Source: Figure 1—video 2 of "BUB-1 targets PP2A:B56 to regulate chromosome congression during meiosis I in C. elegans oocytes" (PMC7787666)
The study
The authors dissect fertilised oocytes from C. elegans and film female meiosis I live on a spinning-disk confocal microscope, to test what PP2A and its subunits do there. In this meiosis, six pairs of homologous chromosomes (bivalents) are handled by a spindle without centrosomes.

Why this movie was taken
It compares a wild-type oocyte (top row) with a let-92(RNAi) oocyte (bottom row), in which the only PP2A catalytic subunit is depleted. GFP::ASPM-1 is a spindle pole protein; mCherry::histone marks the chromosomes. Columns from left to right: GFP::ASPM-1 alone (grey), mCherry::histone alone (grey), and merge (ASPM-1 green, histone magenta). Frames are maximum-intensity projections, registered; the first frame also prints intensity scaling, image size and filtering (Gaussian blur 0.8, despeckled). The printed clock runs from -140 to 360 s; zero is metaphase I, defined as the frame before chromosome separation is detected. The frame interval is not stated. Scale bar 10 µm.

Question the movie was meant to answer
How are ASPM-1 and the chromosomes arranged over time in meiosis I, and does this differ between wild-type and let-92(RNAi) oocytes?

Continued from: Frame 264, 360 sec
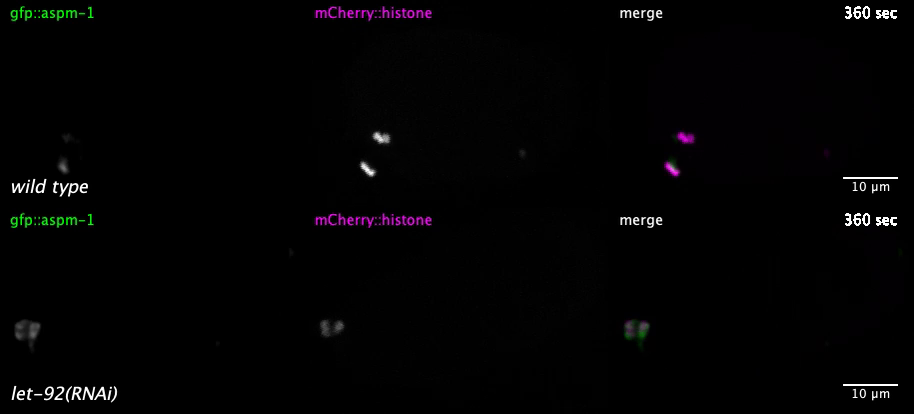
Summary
A *C. elegans* oocyte segregates homologues without centrosomes: microtubules assemble around the bivalents, and motors and minus-end proteins such as ASPM-1 organise two poles. The wild-type oocyte already had two ASPM-1 poles about 7 µm apart at -140 s. Its spindle then shortened and gained ASPM-1, with bivalents aligned in two rows by -20 s and poles about 3.6 µm apart at 0 s. Homologues began to part at 20 s while the axis turned, and formed two clear sets by 60 s, with poles about 2.7 µm apart. ASPM-1 left the interior pole from about 80 s and the cortical pole mainly after 120 s, yet the sets kept moving apart, to about 3.5 µm at 180 s and 6.3 µm at 360 s.

The PP2A-depleted oocyte recruited at least as much ASPM-1 at the start but did not build lasting opposed poles. Fibre-like patches at -140 s became changing foci. ASPM-1 then rose by at least a third at 20 s, drew into a crescent and an opposed clump at 60-140 s, and became a patchy shell that dimmed after about 200 s. Chromosomes formed no stable plate; they opened into a horseshoe from 200 s, and two clusters about 2.5 µm apart appeared only at 360 s.

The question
The movie answers this clearly for these two oocytes, but only partly in general. In wild type, ASPM-1 marks two poles flanking the bivalents (-140 s), caps an aligned plate (-20 s), overlaps separating homologues (60 s), then fades toward their inner faces and the bridge (180 s) and is nearly lost (360 s). In let-92(RNAi), ASPM-1 surrounds a chromosome cluster in patches, clumps or a shell, without two stable poles, a plate or timely segregation. Whether the clusters at 360 s reflect late separation or a turned ring is unresolved; in a companion let-92 recording with CLS-2, a two-part chromosome group near 340-380 s was one cluster again by 440 s. One oocyte per condition cannot show consistency, and how zero was set without visible separation is unclear.

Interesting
1. Wild-type homologues travel from about 3 to 6.3 µm apart as polar ASPM-1 disappears, and move faster at 180-240 s than at 120-160 s. This suggests force from microtubules between them, with poles dispensable or even acting as brakes, as laser ablation has indicated (PMC5684144). Moderately confident; the microtubules are unlabelled. Test by imaging tubulin and ASPM-1 together and cutting the central region or one pole during late anaphase.

2. Without PP2A, ASPM-1 recruitment and compaction continue, peaking as wild type is in anaphase, but no poles form and ASPM-1 is lost late. PP2A may stabilise pole structure rather than permit clustering. A long cell-cycle arrest is an unlikely cause: in the companion securin recording, the let-92 oocyte destroys securin only about 30 s later than wild type, yet shows no clear segregation. Those are different oocytes, and late dimming here is partly optical. Test with ASPM-1 and securin in the same oocyte, plus acute LET-92 degradation after poles form.

3. Wild-type ASPM-1 leaves the interior side first and stays longer, to the end, on the inner face of the other homologue set, which lies nearer the oocyte edge and is probably bound for the polar body. Cortical signals could retain it there, but depth differences could mimic this. The asymmetry is clear; its cause is low confidence. Test with a membrane marker, full z-stacks and more oocytes.

